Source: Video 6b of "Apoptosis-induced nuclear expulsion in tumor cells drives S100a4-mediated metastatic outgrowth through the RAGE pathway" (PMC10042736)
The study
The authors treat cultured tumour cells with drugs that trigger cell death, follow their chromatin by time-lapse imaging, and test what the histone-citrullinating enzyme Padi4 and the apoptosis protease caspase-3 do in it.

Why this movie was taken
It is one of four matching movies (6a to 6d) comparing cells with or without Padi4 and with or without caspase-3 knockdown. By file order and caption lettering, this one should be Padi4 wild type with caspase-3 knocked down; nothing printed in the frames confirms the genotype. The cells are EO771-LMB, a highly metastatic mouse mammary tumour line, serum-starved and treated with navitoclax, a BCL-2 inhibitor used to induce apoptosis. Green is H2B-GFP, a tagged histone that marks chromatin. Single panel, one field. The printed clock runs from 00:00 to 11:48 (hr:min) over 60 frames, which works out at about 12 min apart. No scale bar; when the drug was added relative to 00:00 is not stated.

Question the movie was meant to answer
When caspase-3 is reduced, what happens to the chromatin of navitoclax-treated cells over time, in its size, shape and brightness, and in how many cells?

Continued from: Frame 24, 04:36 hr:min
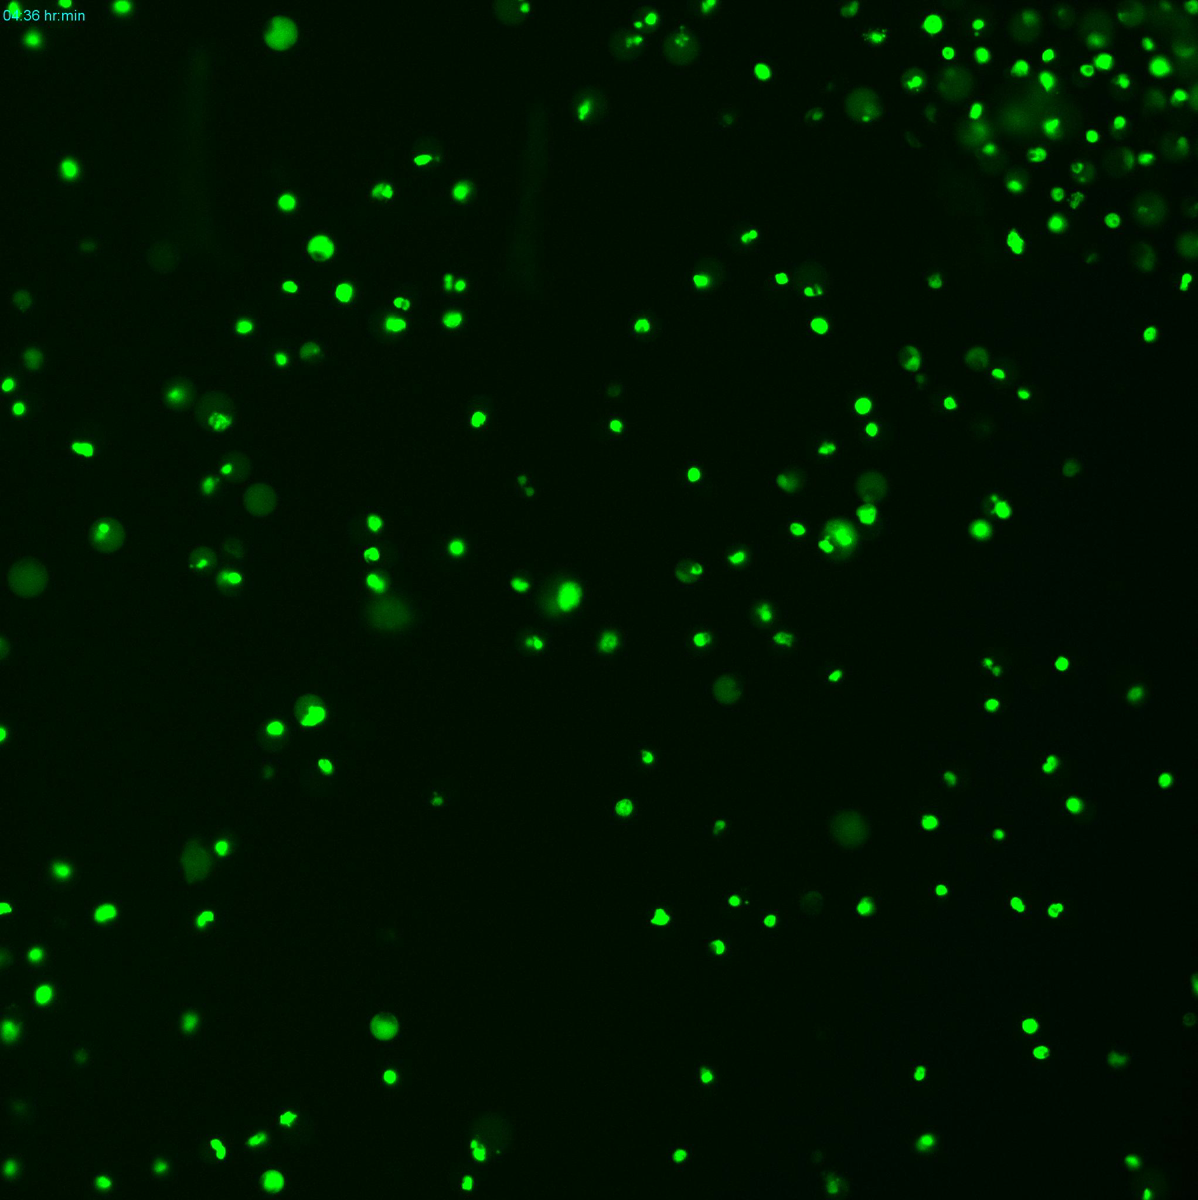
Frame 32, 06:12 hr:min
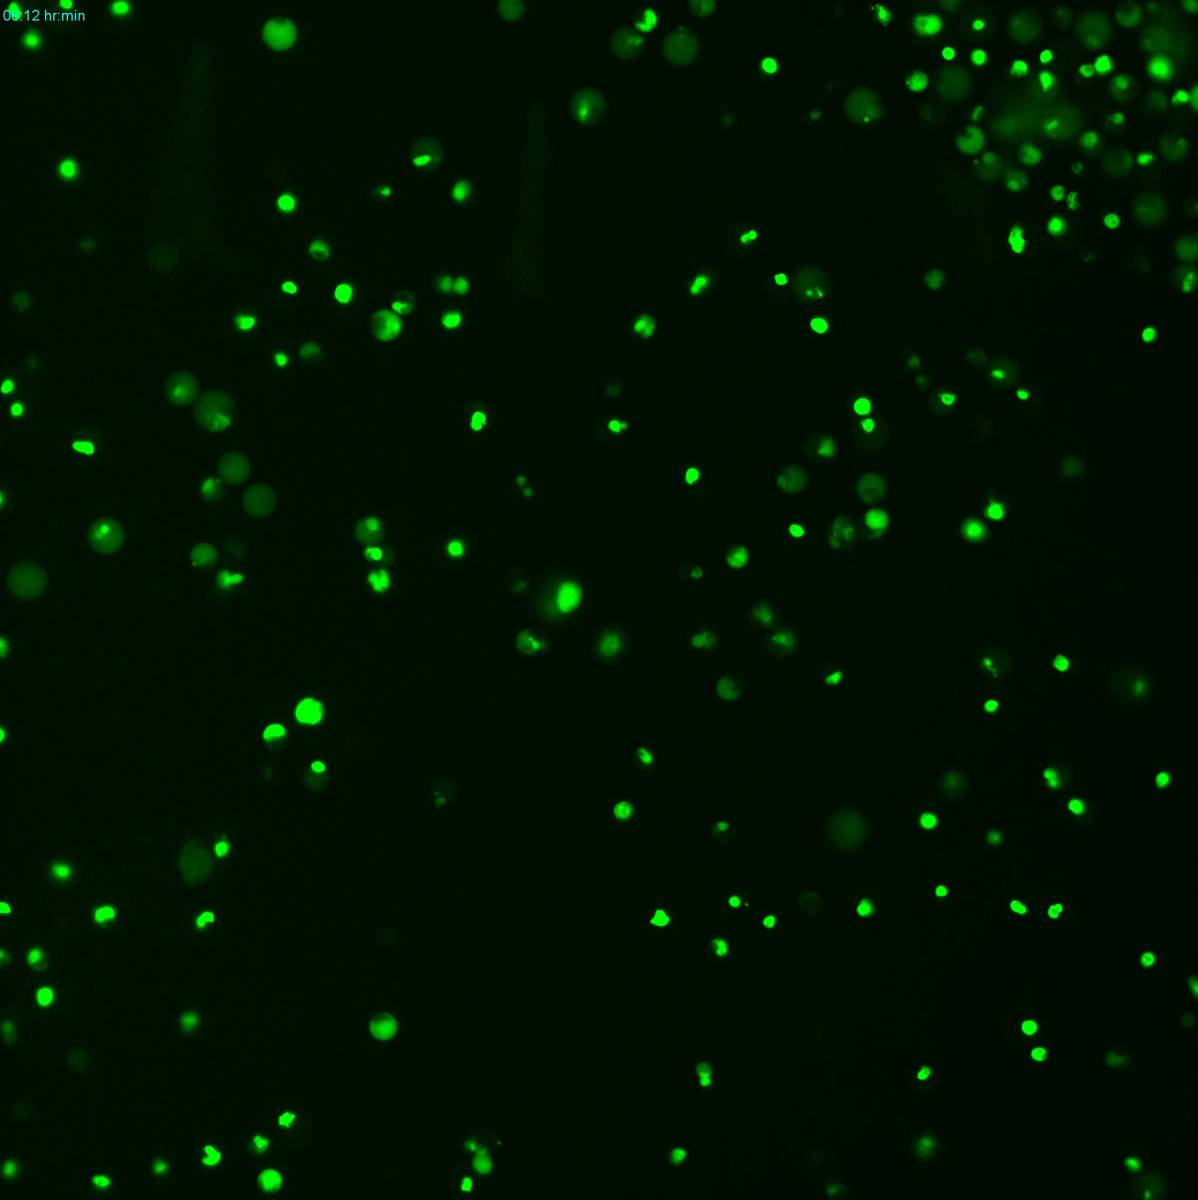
Dying cells keep passing from condensed chromatin to dispersed, still-contained histone, and several intermediates now progress. The two haloed cells in the left cluster fill out as broad discs with softened remnants, and a smaller neighbour loses its compact spot to become an even disc. Matching discs form along the upper edge, in the top nucleus of the aligned trio and in the dense group. One lower-left cell fills almost its whole outline brightly without losing total signal, so dispersal can precede histone loss, although clipping may hide internal texture.

Elsewhere H2B-GFP is lost, often suddenly. A haloed cell left of the lobed mass loses its halo between 05:00 and 05:12 and keeps only a small spot, and a compact nucleus near the centre drops by more than half between 05:36 and 05:48. The lobed mass and its diffuse cloud fade to dim, granular pieces, mostly between 04:48 and 05:36. Leakage through a ruptured membrane or histone digestion would fit, though overlapping cells in the mass may also have separated. Large older discs barely change, so containment fails at different times.

The abrupt cloud by the trio was gone by 04:48, when another appeared briefly beside the lobed mass; both were probably drifting, out-of-focus material, and a free-floating compact cell also crosses the lower field in this period. Many nuclei remain compact.

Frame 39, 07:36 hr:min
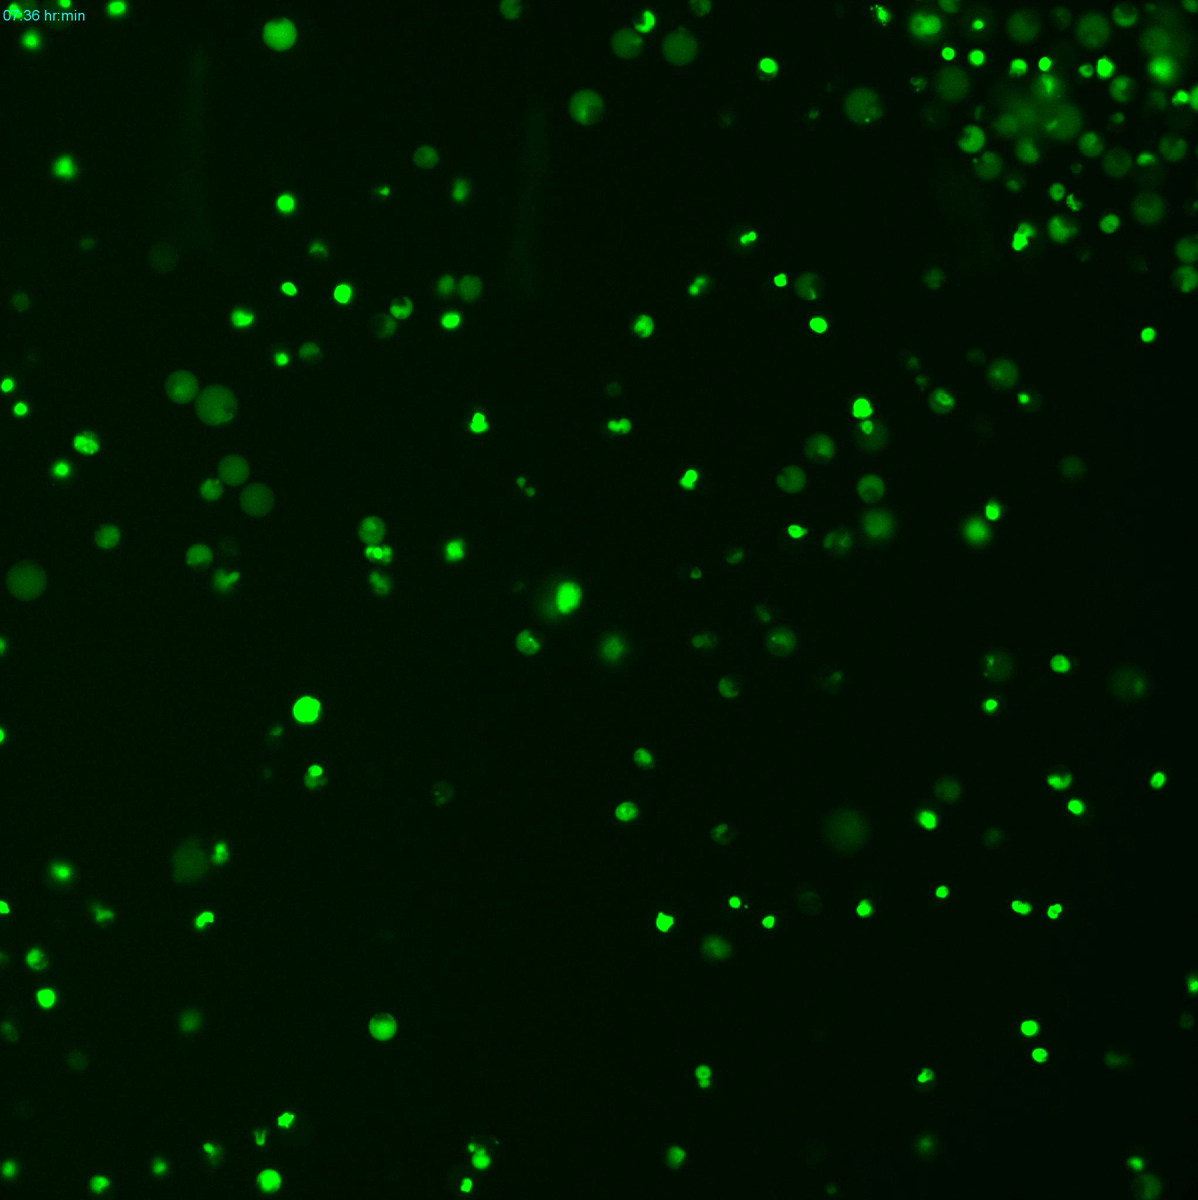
Containment keeps failing one dying cell at a time, and each failure is abrupt. The disc near the left edge that had held its bright remnant for hours changes between 06:36 and 06:48. Its outer halo disappears, its remnant dissolves, and a smaller, even disc is left. A large haloed cell above the left cluster also ends as a smaller, dim disc. The swollen outer membrane has probably burst, releasing soluble H2B-GFP as the remaining chromatin loosens. Entering calcium could activate Padi4 then, though ion or water entry alone might loosen it. This revises my single "dim disc" endpoint: large discs may be swollen cell bodies, smaller ones decondensed nuclei.

Other cells skip a long-lived disc. The bright cap at lower left spreads at 06:36 and is only a trace by 07:12, and a bright dome right of centre fades over 07:00 to 07:36. Elsewhere filling continues, including several cells right of centre. Compact nuclei are still common, but cells with haloes, discs or dim remnants are now at least as frequent. A bright nucleus appearing near the left edge at 06:36 probably drifted in.

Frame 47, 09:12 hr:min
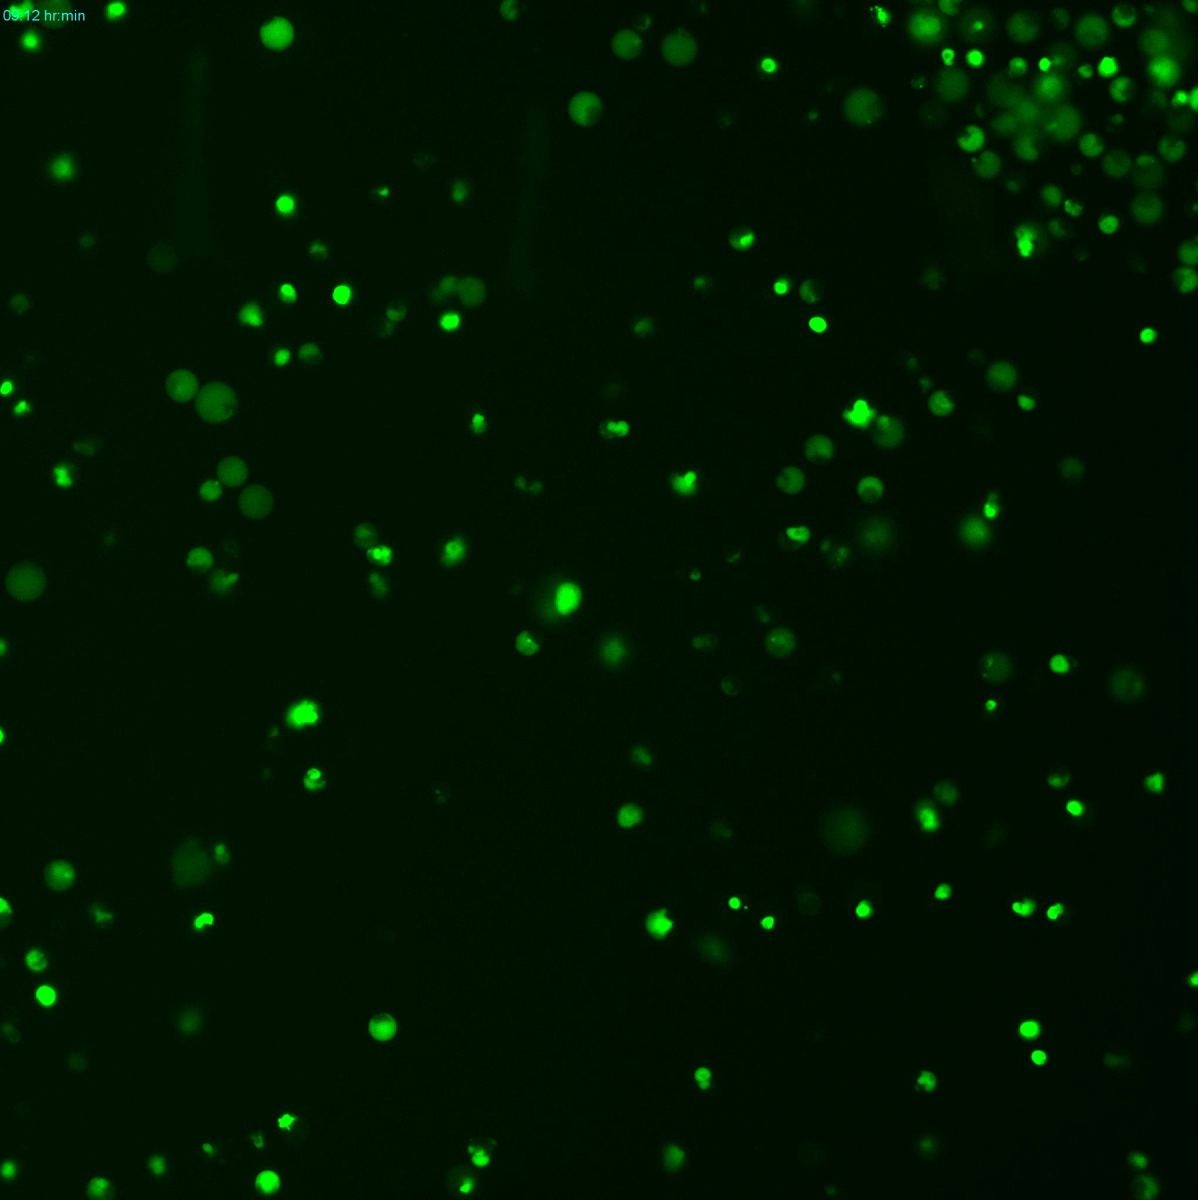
The dying cells keep feeding both steps, leakage of histone into a contained halo and then loss, and the losses have added up: outside the dense group, about half of the bodies are now dim and only about a third are still compact and bright. The smaller, even disc near the left edge fades to a trace by about 08:12, so a decondensed nucleus looks like a short-lived intermediate rather than the endpoint I suggested. A bright, clumped cell above it dims sharply between 07:36 and 07:48, then shrinks to a faint remnant. Several others, including lobed nuclei above centre, also dim. Membrane rupture would release H2B-GFP this quickly, with proteases, nucleases or Padi4 possibly freeing it from DNA.

Meanwhile, other cells enter the earlier step. The very bright, smooth nucleus at lower left becomes lobed with a hazy margin by about 08:24, perhaps nuclear-envelope failure, although its signal was clipped before and lobes may have been hidden. A hazy compact cell further down fills into a broad disc. The large discs on the left barely change, so an intact outer boundary probably still retains their histone.

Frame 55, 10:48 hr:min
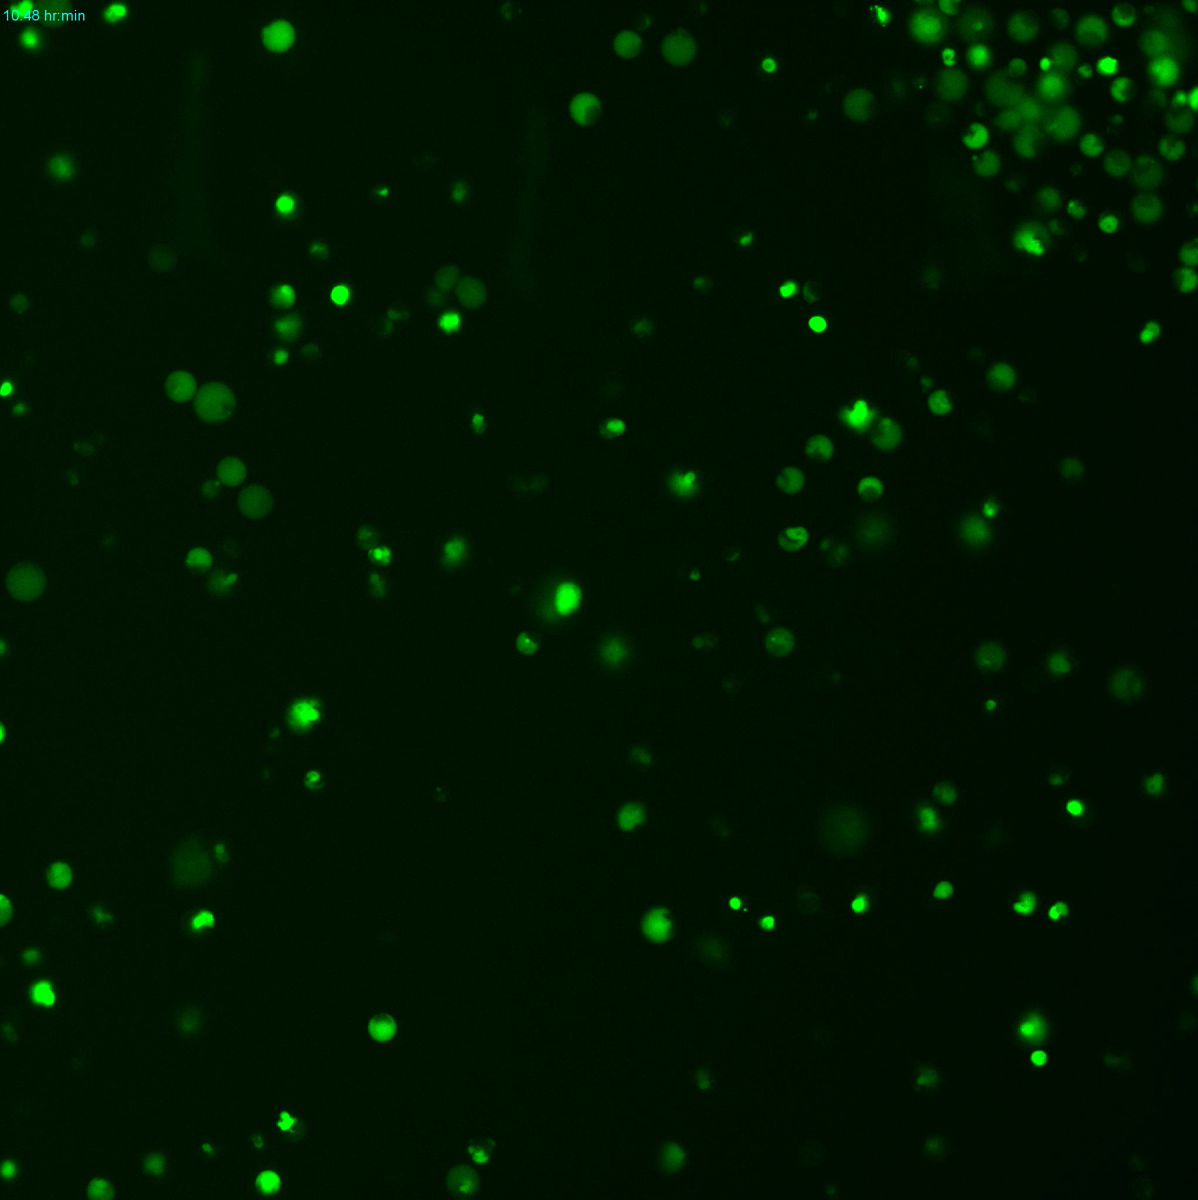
The dying cells keep leaking histone from condensed nuclei into the cell body, then losing it. H2B-GFP now fills broad halos around the nuclei of several late starters. These include the very bright lobed nucleus at lower left, whose hazy margin is now a halo, a compact nucleus at lower right, and an irregular one below centre that becomes a notched disc. Near the lower edge, a cell's bright remnant fades to a faint spot as its disc brightens.

Loss is still quick in individual cells. The clumped nucleus near the left edge fades to a trace within about 36 minutes, and the small disc beside two large ones loses half its signal around 10:00, while those two barely change. Right of centre near the lower edge, a compact nucleus with no earlier disc loses about 70% of its signal between 10:24 and 10:36, so a filled cell body is not an obligatory step before loss.

An upper cell right of centre loses its halo around 10:24 but keeps a compact remnant. Histone release therefore need not fully decondense chromatin, so boundary rupture alone may be insufficient; Padi4 activity or protease access could differ between cells. Only about a fifth to a third of nuclei remain compact and bright.

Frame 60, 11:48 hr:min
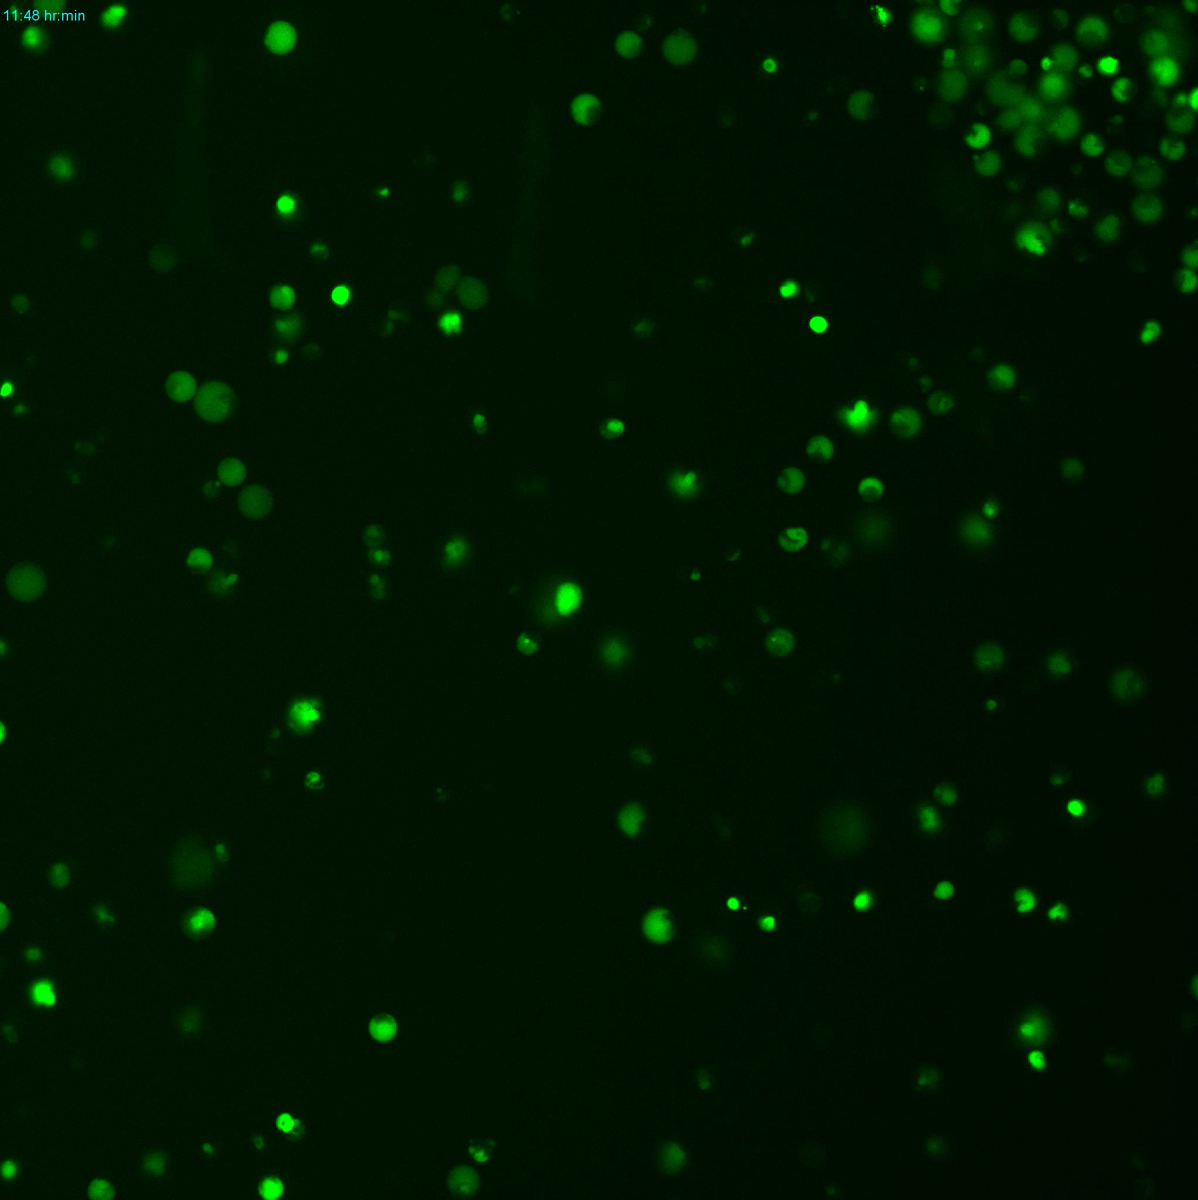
The dying cells are still asynchronous as the movie ends: some are only now leaking histone into the cell body while others abruptly lose it. The two-lobed nucleus at lower left now sits within a newly filled, round H2B-GFP halo. A notched cell right of centre loses over half its brightness in the last 12 minutes, a disc near the lower left edge loses almost half its signal between 11:12 and 11:24, and the bright member of a vertical trio left of centre loses about 40% between 11:00 and 11:12. Dim, textured remnants persist, so a sudden boundary failure probably releases soluble histone and leaves the bound fraction behind.

A star-shaped nucleus near the lower edge rounds into a smooth ball by 11:24, but widens as it does so, which suggests late swelling or loosening rather than further condensation. The large left-hand discs barely change and only about a fifth to a third of nuclei are still compact and bright. If caspase-3 is reduced here, chromatin dispersal or histone loss still occurs in most cells, but the histone mostly stays contained or fades rather than spreading into lasting extracellular clouds. Assigning that to caspase-3 or Padi4 needs the matched movies.

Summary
Navitoclax blocks BCL-2-type survival proteins, allowing mitochondria to trigger caspases. H2B-GFP reports what then happens to the chromatin. At 00:00 many nuclei are already condensed or hold chromatin in rims and clumps. Nearly half shrink further by 00:12; by 01:24 most are small and bright, with a few fragmented.

A slower, asynchronous phase follows. Histone signal spreads from condensed nuclei into wider, round, bounded bodies, probably swollen cells with leaky nuclei. Remnants often dissolve, leaving smooth discs; this is common by 04:36 and widespread by 09:12. From the first hour, but mostly after 03:00, individual cells lose signal, often within a single 12-min interval, consistent with outer-membrane failure.

Bright nuclei or bodies fall from about 190 at 00:00 to about 100 at 07:36 and 50 at 11:48, and total cell signal falls by almost half. At 11:48 discs, haloed nuclei and faint remnants together outnumber bright compact nuclei. Dispersed histone mostly stays contained or fades; escape shows only as brief hazes (00:36, 04:24), not as lasting clouds.

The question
Here chromatin first becomes smaller and more concentrated (median nuclear width down about 10% by 01:24). In many cells the signal later spreads into dimmer, smoother, rounder bodies, the largest two to three times the width of a compact nucleus, or fades to a trace. Outside the dense group, roughly half the bodies look compact at 04:36, a third at 09:12 and a fifth at 11:48; these are approximate, because cells drift, overlap, clip and defocus.

The matched movies suggest an effect of timing and extent. In 6a (both genes wild type by caption) chromatin expands instead of shrinking in the first 1.4 h: wide bodies rise from about 17% to 46%, against 7% to 9% here, and reach 27% here only at the end. Both Padi4-knockout movies (6c, 6d) also shrink early and stay mostly narrow. Less caspase-3 therefore goes with delayed, reduced expansion, resembling Padi4 loss early on. These are single fields with different brightness and density, knockdown is not shown, and dosing times are not printed, so this is association only.

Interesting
1. Dispersed histone can stay contained for hours. Two large left-hand discs, formed by 01:24, persist to 11:48; one keeps its total signal and the other loses only about a fifth, which argues against general bleaching. Other cells lose signal abruptly. Membrane-rupture timing may differ between cells, perhaps through NINJ1, which swelling activates and which helps release large molecules in secondary necrosis [PMC10657445] (moderate confidence). Test with a membrane marker, a viability dye and NINJ1 loss.

2. Large dim discs also form in the Padi4-knockout movies, so filling of the cell body probably does not need Padi4; early, widespread expansion is the step that differs. Many late discs here contain dark sectors or notches that exclude H2B-GFP (09:12, 11:48); vacuoles, swollen organelles or blebs are possible. Test with citrullinated-histone staining and organelle dyes.

3. Some cells lose their halo but keep a compact or textured remnant, such as the upper cell right of centre at about 10:24, and at least one compact nucleus loses most signal without an earlier disc. This suggests a soluble histone pool and a DNA-bound one (moderate confidence), so a halo need not mean released DNA. Test by imaging a DNA dye and citrullinated histone H3 alongside H2B-GFP, with photobleaching recovery and Padi4 or nuclease inhibition.

